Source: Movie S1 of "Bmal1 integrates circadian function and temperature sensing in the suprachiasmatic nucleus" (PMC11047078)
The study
The authors keep slices of the mouse suprachiasmatic nucleus (SCN, the master circadian clock of mammals) alive in culture and film reporters for days, to study how the clock and temperature act on Rbm3, a gene known for its response to cold.

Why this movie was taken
It is part of the first description of a new Rbm3 reporter, at a constant 37°C. One slice, carrying two reporters delivered by AAV, is shown in two panels. Left (red): Syn-jRCaMP1a, a fluorescent reporter of calcium inside neurons. Right (magenta): Rbm3-Luc, luciferase driven by the Rbm3 minimal promoter, whose light reports transcriptional activity. The caption gives no genotype; probably wild type. The caption says one image every 30 min for five days; the printed clock runs from 00:00 to 124:00 (apparently h:min), but the file has 205 frames, fewer than that interval would give, so the exact step per frame is uncertain. Scale bar 100 µm.

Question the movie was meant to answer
Do the two signals change over several days at constant temperature, where in the slice, and how do they compare in timing?

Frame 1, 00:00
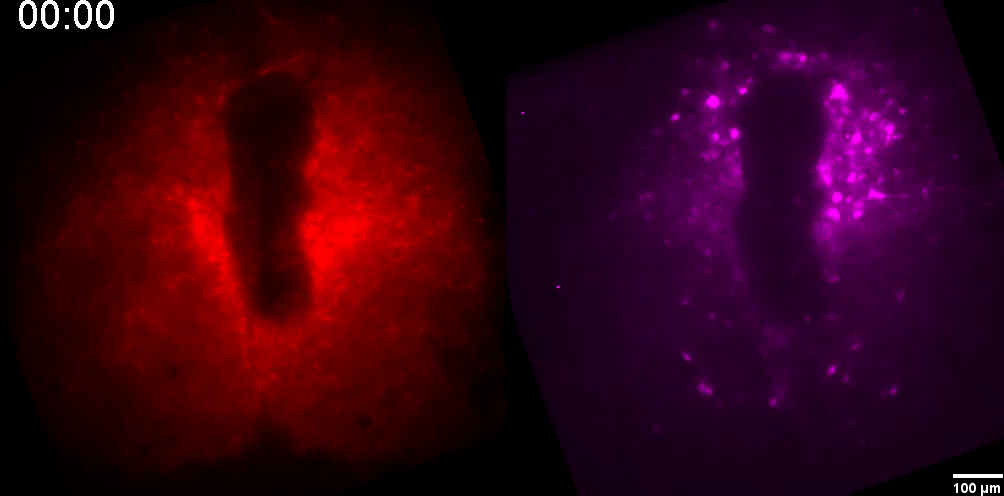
The mouse SCN is a pair of nuclei flanking the third ventricle, the dark midline slot here, with the optic chiasm probably beneath. In its neurons, CLOCK and BMAL1 drive Per and Cry, whose proteins later repress them, giving a cycle of about 24 h. This loop shapes electrical activity, so neuronal calcium is known to rise in circadian day and fall at night, while synaptic and peptide signals such as VIP keep the cells in step. Rbm3 encodes an RNA-binding protein induced by mild cooling, so in the animal the daily body temperature cycle could drive it. Holding the slice at 37°C removes that cue: any daily Rbm3-Luc rhythm would have to arise within the tissue.

At the start, neurons on both sides carry jRCaMP1a signal, strongest beside the middle and lower ventricle and merging across cell bodies and neuropil. Rbm3-Luc is already active without cooling, in discrete cells clustered along the upper ventricle, more strongly on one side, with scattered cells below. The cluster reaches almost 500 µm above the ventricle floor, so its upper cells probably lie above the SCN, in periventricular hypothalamus. One luminous cell appears to extend a process laterally, suggesting a neuron or glial cell. This patchiness may reflect uneven AAV delivery as much as promoter activity. One frame cannot give the phase of either signal.

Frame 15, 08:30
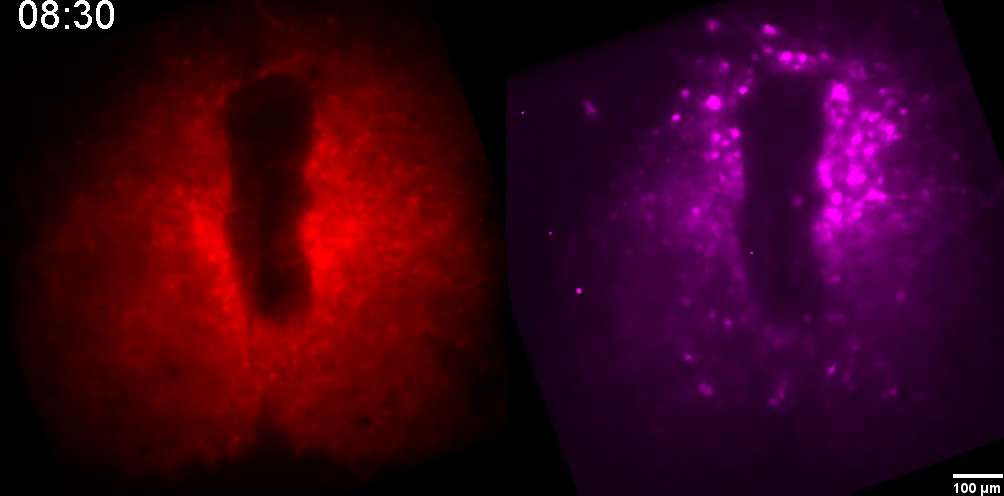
Neurons and other transduced cells beside the third ventricle are increasing Rbm3 promoter activity, although the slice is held at 37°C. Rbm3-Luc climbs gradually over these 8.5 h: cells in the stronger cluster brighten until they nearly merge, faint cells emerge from a growing diffuse glow on the opposite side, the ventral glow also strengthens, and an isolated cell far to the side lights up from background. Several bright scattered cells below the ventricle hold steady or dim, which argues against a simple slice-wide gain in light or luciferin supply.

The slow climb fits new transcription feeding luciferase, whose level lags the promoter. A circadian drive is one explanation; recovery from handling, including brief cooling during mounting, or continuing AAV expression could also produce a single rise.

Calcium already moves in opposite directions in different regions. Ventral jRCaMP1a rises by about 15% on both sides and nears a crest by 8:30, while the strongest signal, beside the mid-ventricle, softens. The ventral neurons are probably passing a calcium peak while Rbm3-Luc is still rising; a phase difference between regions is possible, but without a full cycle it remains open.

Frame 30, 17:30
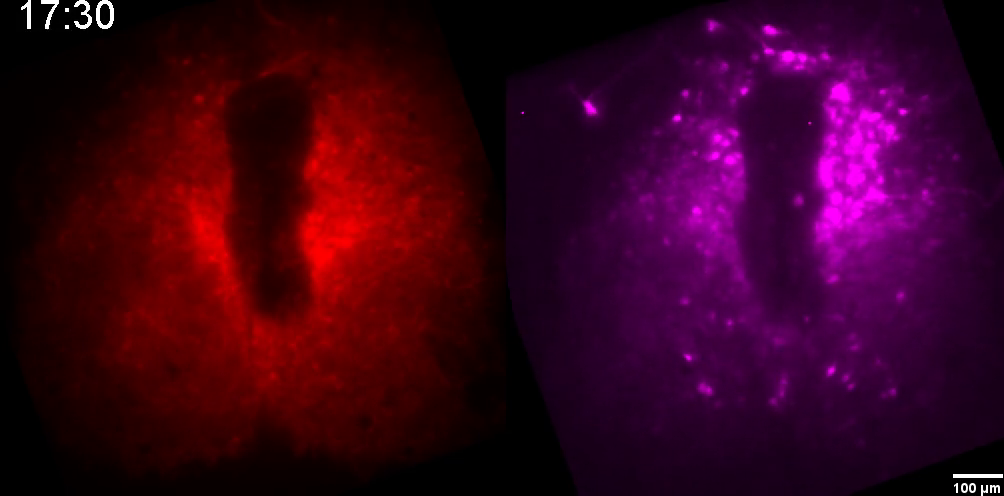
The SCN neurons are moving into a low-calcium phase while Rbm3 promoter output stays high, so the two outputs are separating in time. Ventral jRCaMP1a falls from about 10:00 to near its floor by 17:30, with a smaller fall laterally; neurons beside the mid-ventricle lose less and keep the strongest signal. This fits the circadian fall in firing and calcium known from other SCN slices as day turns to night. Bleaching could contribute, though the uneven loss makes it a poor sole explanation; a later recovery would rule that out.

Rbm3-Luc keeps rising in the periventricular clusters on both sides, but the diffuse ventral glow levels off after about 12:00, so its climb is not uniform. Luciferase persistence could hide a fall in ventral transcription here. Single cells also behave differently: the isolated cell far to the side brightens steadily, revealing its processes, while a very bright cell near the upper ventricle goes out between two successive frames, near 15:00. Luciferase turnover or a clock could not remove that much light within half an hour, so that cell probably died or lost its ATP. Rbm3-Luc has yet to show a tissue-wide decline, so its rhythmicity remains unproven.

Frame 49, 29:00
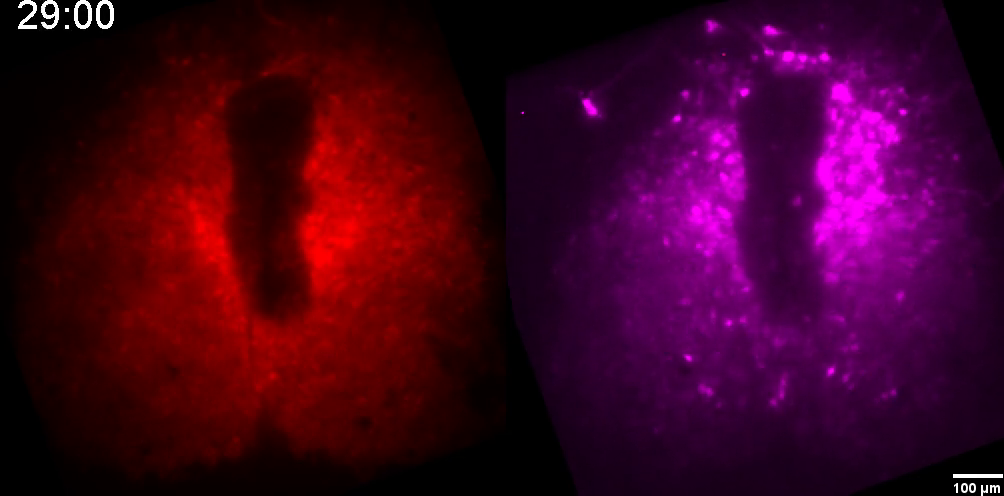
The SCN neurons are entering a second high-calcium phase, so the dip near 17:30 was largely reversible and bleaching cannot be its main cause. Ventral jRCaMP1a reaches its low near 22:00, then climbs through 29:00 on both sides. Neurons beside the mid-ventricle turn earlier: their calcium is lowest near 16:00-19:00, crests around 26:00-27:00 and has begun to ease by 29:00 while ventral calcium is still rising. This fits a self-sustained clock raising excitability again, with a medial group running ahead, like the dorsomedial-to-ventral waves known in other SCN slices [PMC7341843].

Rbm3 promoter output also strengthens as calcium returns. Rbm3-Luc merges further in the stronger cluster, the opposite side gains glow and more distinct cells, and the ventral glow leaves its plateau after about 22:00. The rises overlap, but that does not show that calcium drives Rbm3: the clock could time both, or luciferase could still be accumulating. Without a tissue-wide Rbm3-Luc trough, its rhythm remains unproven.

Some cells above the ventricle and in the scattered ventral group hold steady or dim, so the rise is not a uniform gain across the slice.

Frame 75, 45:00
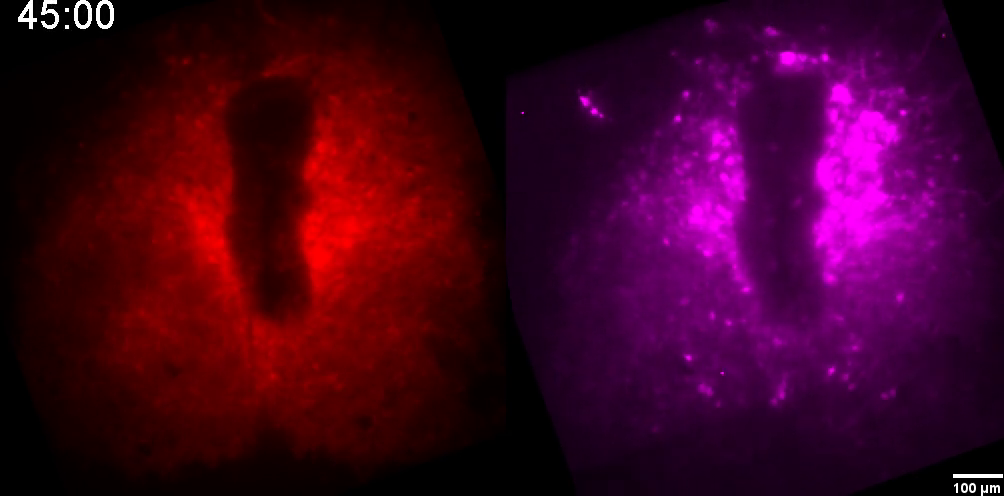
The SCN neurons pass through a second calcium peak and fall back toward low calcium, extending the rhythm beyond the single recovery seen earlier. Ventral jRCaMP1a peaks near 34:30 and fades to a low near 45:30; lateral tissue runs one to four hours ahead. The low comes about a day after the previous one, as expected of a self-sustained clock with circadian control of excitability. Neurons beside the mid-ventricle do the reverse on the side with stronger Rbm3-Luc: they are lowest near 34:00, when ventral calcium is highest, and strengthen from about 40:00 as it falls. Sensor expression or bleaching cannot make neighbouring regions move in opposite directions, so this is probably a real phase difference.

Rbm3 promoter output trails the ventral wave by only a little. Ventral Rbm3-Luc peaks near 36:00, one to two hours after calcium, and then loses roughly a tenth of its signal. This is the first tissue-level decline, and luciferase persistence could explain the lag. The stronger periventricular cluster remains merged, where display saturation may hide a fall.

The isolated lateral cell breaks into separate spots and its long process fades, suggesting damage, so its earlier brightening may not reflect the clock.

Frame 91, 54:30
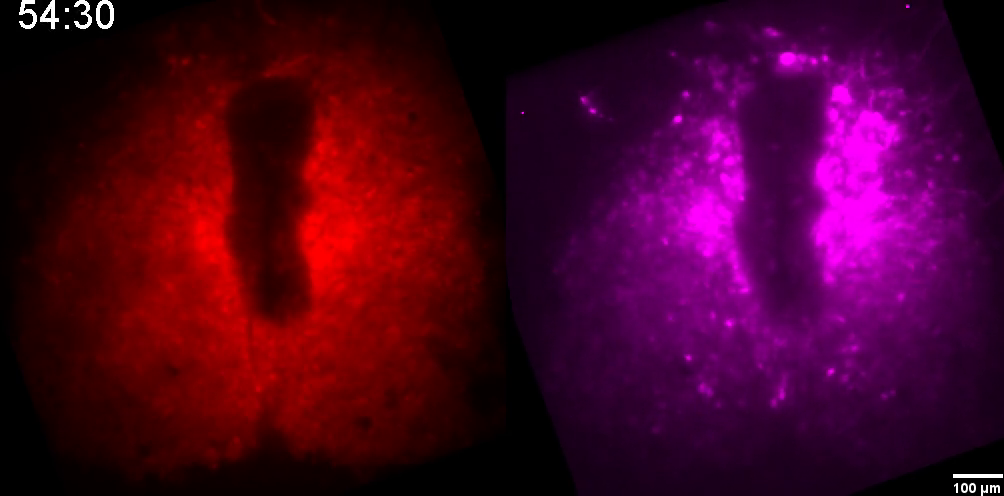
The SCN neurons enter a third cycle of high calcium, with the region beside the mid-ventricle well ahead of the rest. There jRCaMP1a crests near 50:00, about a day after the crest near 26:00-27:00, and by 54:30 it is easing on the side with stronger Rbm3-Luc. Ventral calcium leaves its low only after about 46:00 and is climbing steeply at 54:30, with lateral tissue slightly earlier. The left and right ventral regions rise together, as expected if coupling keeps the two sides aligned, while each side keeps an internal phase difference. The repeat strengthens the case for a self-sustained rhythm at constant temperature.

Rbm3 promoter output rises again in the same order. Rbm3-Luc cells beside the mid-ventricle merge into brighter patches, most clearly on the weaker side, and crest around 54:00, a few hours after local calcium. Lateral glow recovers from about 45:00 and ventral glow from about 48:00, both still increasing at 54:30. This is a second Rbm3 upswing, with each region trailing its own calcium; luciferase accumulation probably adds to the delay.

The isolated lateral cell keeps fading.

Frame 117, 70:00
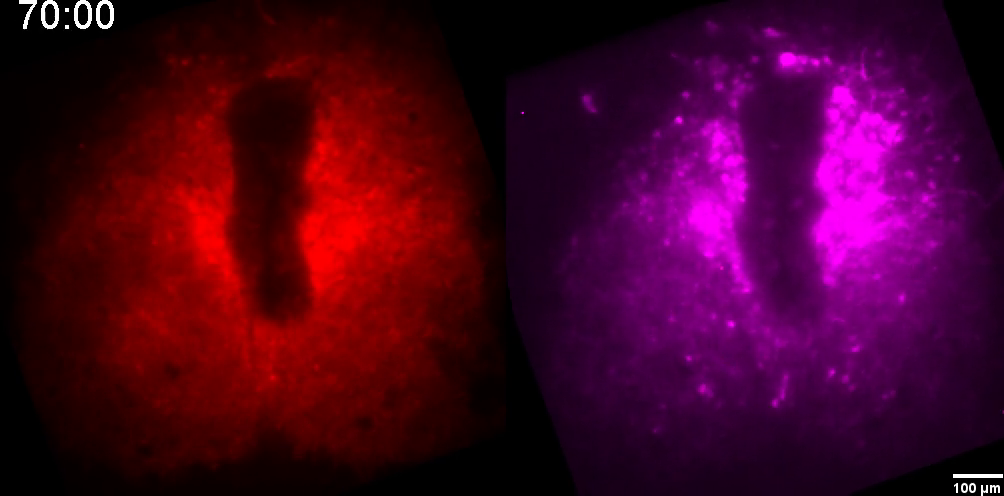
The SCN neurons complete their third ventral calcium peak and return to a low phase, about a day after the previous cycle. Ventral jRCaMP1a peaks near 60:00 and is at its low by about 70:30, with lateral tissue slightly ahead. Neurons beside the mid-ventricle again move the other way: on the side with stronger Rbm3-Luc they are lowest near 58:00 and climb through 70:00 while ventral calcium falls. Their last crest, near 50:00, came about 10 h before the ventral one; in the cycle before, the gap was about 8 h. The medial group therefore leads, perhaps by a growing margin, unlike a wave with a fixed phase order.

Rbm3 promoter output repeats its delayed swing. Ventral Rbm3-Luc peaks near 62:00, about 26 h after its first peak and two hours after calcium, then weakens toward 70:00. This second rise and fall makes a tissue-level Rbm3 rhythm without temperature cycles likely, although luciferase persistence still inflates the lag. The saturated periventricular clusters reveal little of it.

The isolated lateral cell dims to a small remnant near 63:00, then starts to regain light as a single elongated body by 70:00, so it is not simply dead.

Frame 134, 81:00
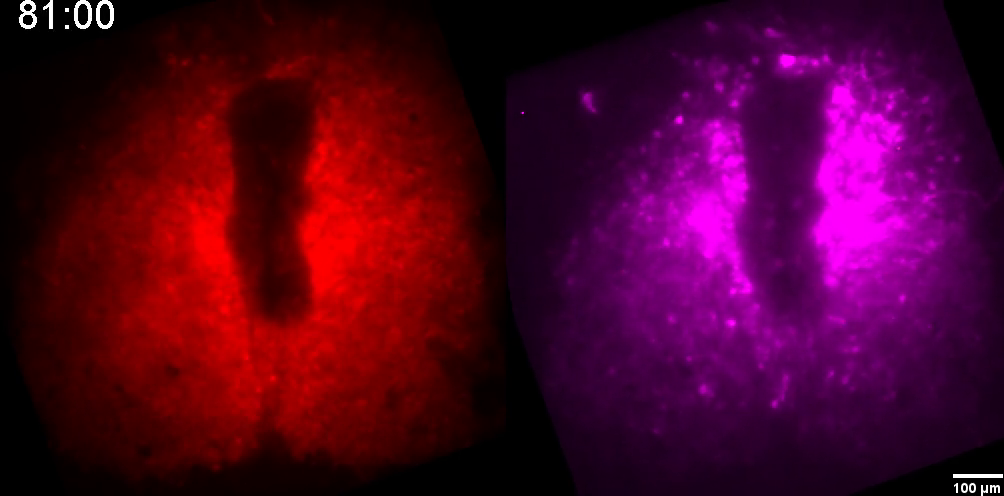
The SCN neurons beside the mid-ventricle and those in the ventral tissue now exchange roles: medial calcium crests and falls while ventral calcium rises. jRCaMP1a beside the mid-ventricle is highest near 73:00-74:00 and has visibly eased on both sides by 81:00, whereas ventral signal leaves its low near 71:00 and is about a quarter brighter by 81:00. The clock therefore keeps driving excitability after more than three days at constant temperature, with no sign of damping ventrally. Left and right stay aligned ventrally, but each side holds regions nearly opposite in phase. The slowly rising baseline in both regions probably reflects continuing sensor expression.

Rbm3 promoter output recovers region by region. Rbm3-Luc cells in the stronger periventricular cluster merge again, cresting a few hours after local calcium, and more small cells stand out in the upper and lateral part of the weaker side. Lateral glow rises from about 69:00, while ventral glow reaches its low near 75:00 and has only begun to climb by 81:00; several scattered ventral cells dim. Ventral Rbm3 output thus trails ventral calcium, probably partly through luciferase turnover; causation remains open.

The isolated lateral cell recovers part of its former light by about 78:00, which argues against steady degeneration.

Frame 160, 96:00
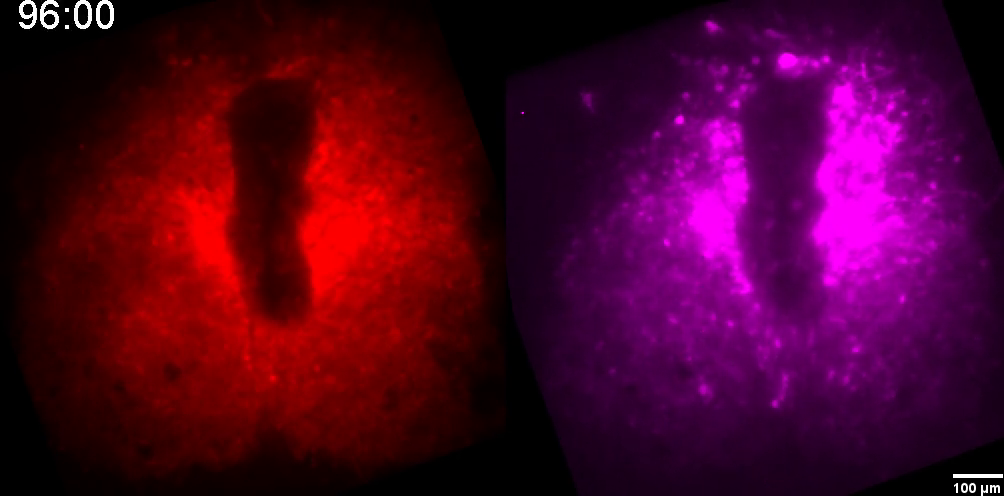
The SCN neurons pass their fourth ventral calcium peak with the medial and ventral groups now close to antiphase. Ventral jRCaMP1a peaks near 86:00 and falls to a low by about 96:00-97:00. Beside the mid-ventricle, calcium is lowest near 82:00-83:00 and then brightens on both sides to a crest at about 95:00-97:00. Successive ventral peaks are about 25.5 h apart, but medial crests on the side with stronger Rbm3-Luc are only about 23.5 h apart, so the medial lead has grown from about 8 h on the second day to nearly half a cycle. The simplest reading is a shorter-period medial group that the rest of the network does not fully hold in step. Rat SCN slices contain a medial short-period region and a longer-period remainder [PMC9578605], and some mouse slices hold a small dorsal region with divergent calcium phase [PMC5562299].

Rbm3 promoter output again follows each region's own calcium: ventral Rbm3-Luc peaks near 88:00, about two hours after ventral calcium, then eases, while by 94:00-96:00 the mid-ventricular patch on the weaker side brightens and becomes more compact. Luciferase persistence and saturation blur the exact timing.

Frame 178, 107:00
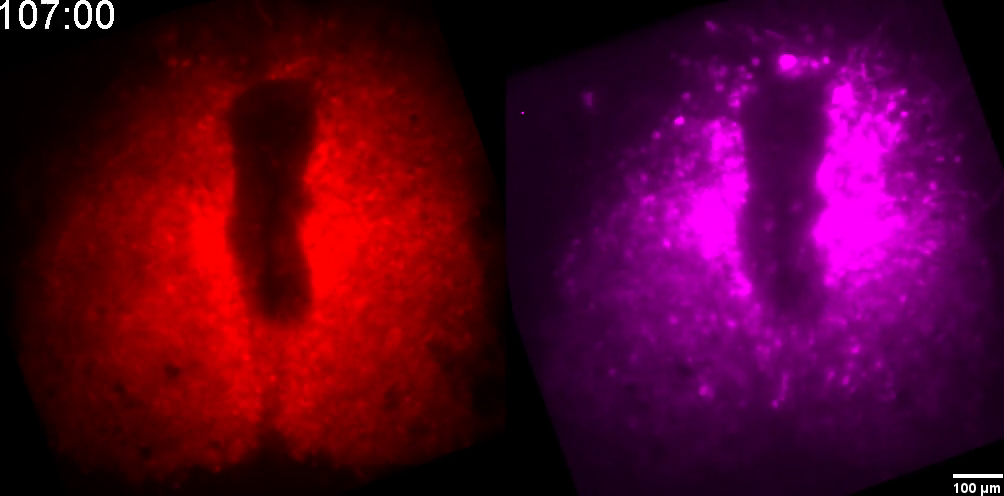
The SCN neurons enter a fifth cycle with medial and ventral calcium still moving in opposite directions. jRCaMP1a beside the mid-ventricle crests near 97:00, then dims on both sides to a low near 105:00-106:00, although part of this region is saturated and the fall looks small by eye. Ventral calcium leaves its low near 97:00, and by 105:30-107:00 both sides and the tissue beneath the ventricle are broadly high. The clock is therefore still driving excitability on day five, but as two phase groups on each side and not one wave spreading from the ventricle. Ventral lows near 22:00, 45:30, 70:30 and 97:00 give a period of about 25 h, slightly longer than a day.

Rbm3 promoter output follows the same split. Rbm3-Luc cells beside the ventricle fill in on both sides, cresting around 101:00-105:00 where saturation allows a reading. The diffuse ventral glow reaches its low only near 100:00-102:00 and has begun to recover by 107:00, after ventral calcium. This repeats the earlier cycles and supports regional, clock-linked Rbm3 timing, with slow luciferase turnover probably adding to the lag.

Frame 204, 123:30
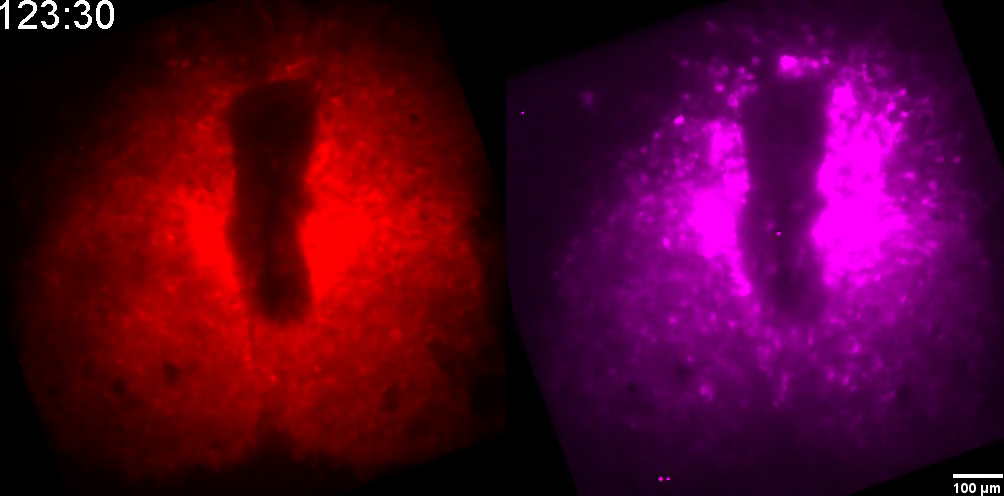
The SCN neurons pass their fifth ventral calcium peak and end the recording near another ventral low, so the clock still cycles in its sixth day at constant temperature. Ventral jRCaMP1a peaks near 111:00, about 25.5 h after the last peak, then fades and levels off by about 122:00-123:30. Neurons beside the mid-ventricle rise over the same hours in which ventral calcium falls, on both sides, from their low near 106:00 to a high near 117:00-121:00. The two groups thus remain close to antiphase within each side, while the left and right ventral regions stay together.

Rbm3 promoter output keeps the same regional order. Ventral Rbm3-Luc peaks near 113:00-114:00, about two hours after ventral calcium, then weakens; the mid-ventricular clusters stay filled in, almost fully saturated. The fourth clear ventral peak makes a tissue-level Rbm3 rhythm very likely without temperature cycles, probably driven by the clock. Luciferase persistence could account for much of so short a lag, and saturation hides the medial swing. The movie cannot tell whether calcium drives Rbm3 or both follow the clock.

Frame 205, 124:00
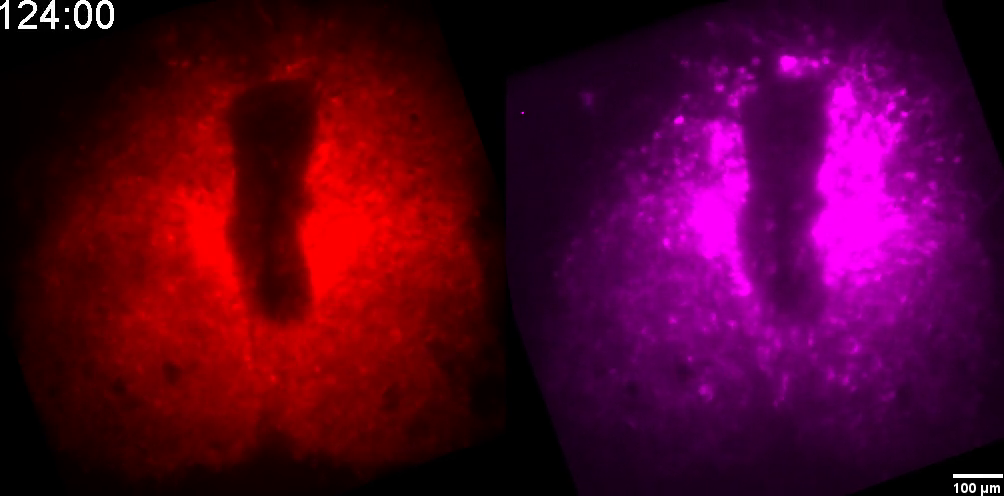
The SCN does not visibly change over this last half hour, as expected when both outputs swing over about a day: 30 min is only about 2% of a cycle. Neurons beside the mid-ventricle still hold high calcium while ventral and lateral jRCaMP1a stays low, and Rbm3-Luc cells remain merged along the ventricle, with ventral glow below its last peak. The steadiness between neighbouring frames also supports reading the earlier slow swings as tissue behaviour, not flicker.

The recording stops before ventral calcium recovers, so this final low cannot be timed and the ventral period of about 25.5 h rests on the earlier peaks and lows. The slice ends with its medial and ventral groups nearly opposite in phase, and Rbm3 promoter output is probably clock-timed at constant 37°C. Separating the clock's role from calcium's would need either to be perturbed.

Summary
In each SCN neuron, a transcription loop of about 24 h, known from other work, shapes excitability and gene output, while coupling coordinates the cells. Here jRCaMP1a shows neuronal calcium cycling throughout the recording at constant 37°C. Ventral calcium peaks near 10:00, 34:30, 60:00, 86:00 and 111:00, with lows near 22:00, 45:30, 70:30 and 97:00: a period of about 25.5 h, with lateral tissue somewhat earlier and left and right ventral regions together. A smaller group beside the mid-ventricle crests near 26:00-27:00, 50:00, 74:00 and 97:00, a period of about 23.5 h on the side where it is clearest. Its lead over ventral tissue grows from about 8 h to nearly half a cycle.

Rbm3 promoter output starts in discrete periventricular cells and climbs through about 29:00, perhaps from recovery or continuing AAV expression. Ventral Rbm3-Luc then rises and falls, peaking near 36:00, 62:00, 88:00 and 113:00, one to three hours after ventral calcium. The clock probably drives this rhythm; whether calcium relays it is unknown.

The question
Largely answered for the ventral SCN. Both signals cycle without temperature cycles, and Rbm3-Luc follows calcium closely: compare the ventral tissue at 29:00 (rising) with 70:00 and 96:00 (low, with a bright mid-ventricular zone). Beside the mid-ventricle Rbm3-Luc also seems to follow local calcium by a few hours, but the clusters (70:00, 96:00, 124:00) become too saturated to show their full swing. Luciferase persistence probably adds to every lag, and a rising baseline in both reporters, probably AAV expression, shifts the apparent times slightly. In another slice of this study, labelled wild type (Movie S3), both reporters also cycle at 37°C, Rbm3-Luc about one sixth of a cycle after calcium. Whether calcium causes the Rbm3 rhythm remains open.

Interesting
1. Mid-ventricular calcium falls while ventral calcium rises, and the two drift apart over days. In Movie S3 nearly all regions peak within about 2 h, so this split is not general. A shorter-period medial group, weakly coupled here, would explain it; rat slices hold a medial short-period region [PMC9578605]. I am fairly sure of the opposite phases, less so of the period difference, because trend and partial saturation affect it. Unsaturated single-cell maps over longer recordings, then cutting between regions or blocking VIP signalling, would test it.

2. The brightest Rbm3-Luc cells line the upper ventricle, more on one side, while the strongest calcium rhythm fills a zone about 400 µm tall lower down. Many bright cells may therefore lie above the SCN and use this promoter without a clear rhythm, or AAV dose may explain them. I am unsure. A co-delivered constitutive reporter, cell-type markers and Rbm3 in situ hybridisation would help.

3. Two cells behave unlike the clock. One near the upper ventricle loses its light within half an hour, near 15:00, probably by dying. An isolated lateral cell brightens strongly by 29:00, beads and fades to about 63:00, partly recovers by 78:00, then fades again. Its promoter may respond to stress, since RBM3 is linked to cell survival elsewhere [PMC5021741]. This is a guess from one cell. Viability dyes and a control-promoter luciferase could separate stress induction from nonspecific reporter changes.

